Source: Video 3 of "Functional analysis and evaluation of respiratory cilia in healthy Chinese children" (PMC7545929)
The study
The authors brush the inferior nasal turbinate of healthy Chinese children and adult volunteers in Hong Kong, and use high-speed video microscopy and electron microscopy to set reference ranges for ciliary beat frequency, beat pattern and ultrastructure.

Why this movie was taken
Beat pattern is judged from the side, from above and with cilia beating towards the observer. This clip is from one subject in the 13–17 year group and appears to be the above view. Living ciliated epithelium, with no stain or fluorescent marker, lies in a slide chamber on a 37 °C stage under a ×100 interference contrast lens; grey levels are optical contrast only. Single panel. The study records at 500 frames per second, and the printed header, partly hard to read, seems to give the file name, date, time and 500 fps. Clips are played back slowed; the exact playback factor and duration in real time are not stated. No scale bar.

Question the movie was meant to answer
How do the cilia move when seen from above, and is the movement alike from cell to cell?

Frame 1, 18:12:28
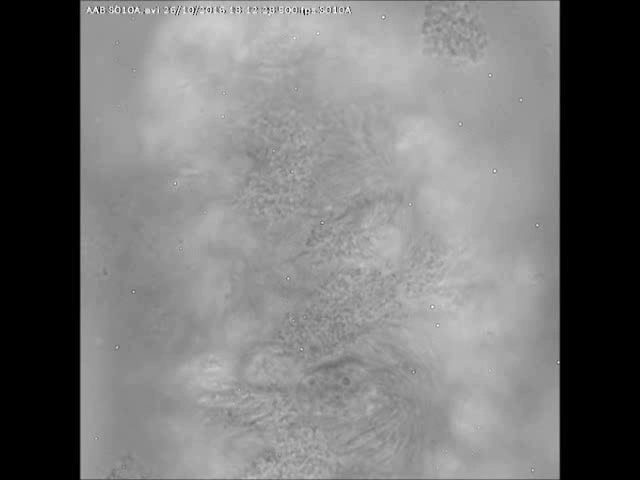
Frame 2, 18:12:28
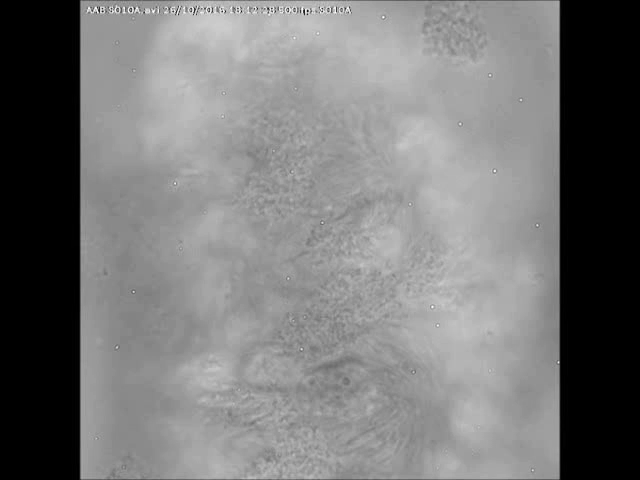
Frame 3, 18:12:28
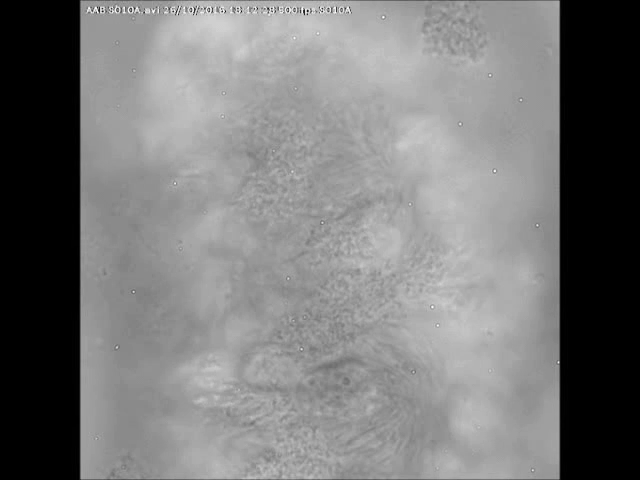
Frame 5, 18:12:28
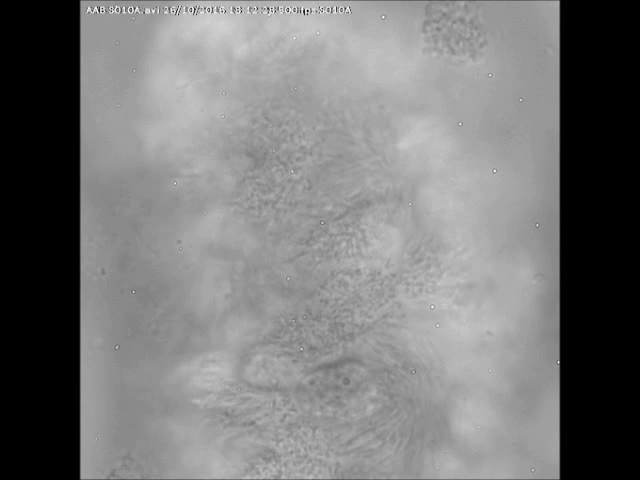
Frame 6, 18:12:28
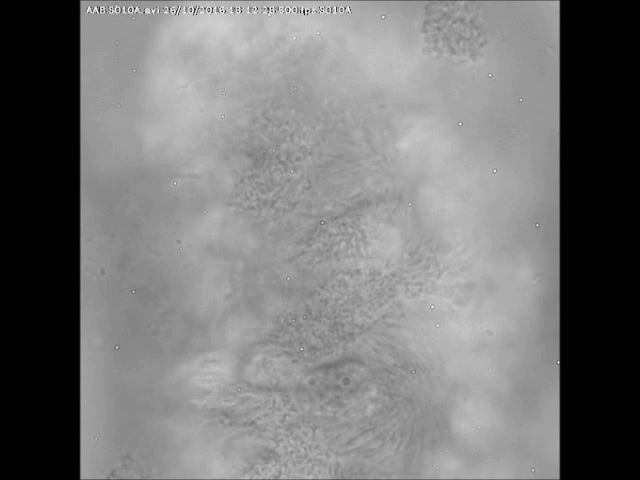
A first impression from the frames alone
Two ciliated groups stay phase-locked across a fold, with a constant third-of-a-cycle delay. Both groups keep a period of about 29 frames. The upper patch's quick sweep follows the other group's sweep away from the smooth cell by about 9 frames in eight successive beats (from my notes). Groups with independent rhythms would be expected to drift, as the lower left groups do. From other work, fluid coupling can hold such a lag in a metachronal wave. Elastic coupling through the rocking tissue is another route and is rarely considered. The fold between them makes it unclear which route acts here. Two groups alone cannot show a travelling wave.

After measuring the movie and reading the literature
Neighbouring groups of airway cilia keep one rhythm
In one nasal sample, two clumps of cilia on either side of a fold stayed in step for about eight beats while 3 of 4 other clumps measured ran at other paces, but the "third-of-a-cycle" delay appears only when opposite strokes are compared; same-direction strokes are about one-seventh of a cycle apart.

What could not be tested comes first. The clip has about eight beats, one subject, and no change of viscosity or stopping of one group. Cause and route of coupling are therefore untested. The statistical test is also weak: two regular clocks of equal rate give a phase-locking value up to 0.996, against 0.997 seen.

What is seen is a bounded phase. Of six ciliated groups measured, the upper tip, the cilia beside the smooth cell and a third group below stay in step. Their whole-movie periods are 28.85, 28.85 and 28.75 frames, with texture giving 28.97, 28.97 and 29.00. The other three, at about 35, 33.5 and 30.6 frames, slip. The reader asked whether the lag would drift once repeated frames were removed: on a distinct-frame clock it does not (phase-locking 0.957-0.977, drift below 0.45 radian on five axes). Yet the match is not perfect. Between the two halves the tip slows from 28.6 to 29.3 frames while the smooth-cell group quickens from 29.1 to 28.5, and the lag widens and narrows accordingly.

The delay needs restating. Timing the tip's rightward sweep from the other group's leftward sweep gives 9 to 11.5 frames in 8 of 8 beats, the reader's figure; on the distinct-frame clock only 4 of 8 beats lie within 0.30-0.37 cycle. These are opposite strokes. In the same direction the smooth-cell group trails by 2.5 to 6 frames, about one-seventh of a cycle, and by 2.2 to 6.7 depending on which tissue motion is subtracted.

In space the phase steps at the fold, and the third group is back near the tip's phase, although its lag also depends on the subtraction. The strips between groups move little and lock poorly. Tissue rocks at or near the same rate, by as much as 1.7 px at the smooth cell and 2.7 px lower down, similar to the smooth-cell group's own 1.6 px. Lock survives subtraction of five local motions, so rocking alone is a poor explanation, but it may shape the lag or the coupling.

I judge ordinary local entrainment most likely (0.65), with chance and shared rocking at 0.15 each. The other four clips last only three to four beats and cannot test a constant lag. The source text and all four figures do not treat phase. Local frequency patches without global synchrony are published in zebrafish nose, and slight offsets between adjacent cells in human bronchi. Only the fold in this one clump is left as new.

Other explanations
1) Both signals are partly one rocking tissue piece. FOR: tissue moves at or near this rate, by up to 1.7-2.7 px in registration, comparable with the smooth group's 1.6 px; lag depends on the motion subtracted. AGAINST: lock survives all five subtractions; tip moves further. As whole cause about 0.15; as a contributor to the lag value, likely.
2) Independent groups of like rate by chance. FOR: only about 8 beats, null PLV up to 0.996, half-movie rates differ. AGAINST: three neighbours match while the other three run at about 30.6, 33.5 and 35 frames. About 0.15.
3) Frame repeats or playback. AGAINST: same result on the distinct-frame clock; other groups slip in the same frames. Under 0.02. Skipped frames cannot be ruled out but affect all groups alike.
4) One travelling wave through all three groups. AGAINST: lag about 0, 4, 0 frames down the line with a step at the fold. Weakened because the mid group's lag runs from -2.1 to 7.3 frames with the motion subtracted. About 0.03.
5) Elastic rather than fluid coupling, within the main explanation: not separable here.

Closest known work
Nearest: PMC9940908 (opened), zebrafish nose: local frequency patches, local synchrony across neighbouring cells, no global synchrony, phase mapped within patches; says this agrees with human airway data (Feriani 2017, not opened). Same: a locked domain beside groups at other rates. Differs: fish, many samples, no fold.
PMC11444503 (opened): human bronchi and ferret trachea; adjacent multiciliated cells slightly out of phase in metachronal waves. Differs: intact airway, micro-OCT.
PMC6467870 (opened): human airway cultures; mucus lengthens coordination, acting like an elastic gel raft. Differs: length scale, no pairwise lag.
PMC9680496 (opened): review of hydrodynamic coupling and intracellular cytoskeletal links.
PMC5799192 (opened): bronchial cultures; no pairwise lag in passages read.
PMC4113993 (abstract only): separated Volvox cells synchronise through fluid alone.
Left as new: only the setting, one brushed human nasal clump with a fold between two groups in step.

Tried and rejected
A check used reversed band limits and is void; a check replaces it. Registration failed in a check and was rerun; it shows more tissue motion than flow did, so my earlier statement that cilia move 2-3 times further than tissue is withdrawn. My earlier "rates agree within 0.3%" is narrowed by the half-movie fits. Absolute frequency is not given because playback sampling is uncertain. A check's gain saturated.

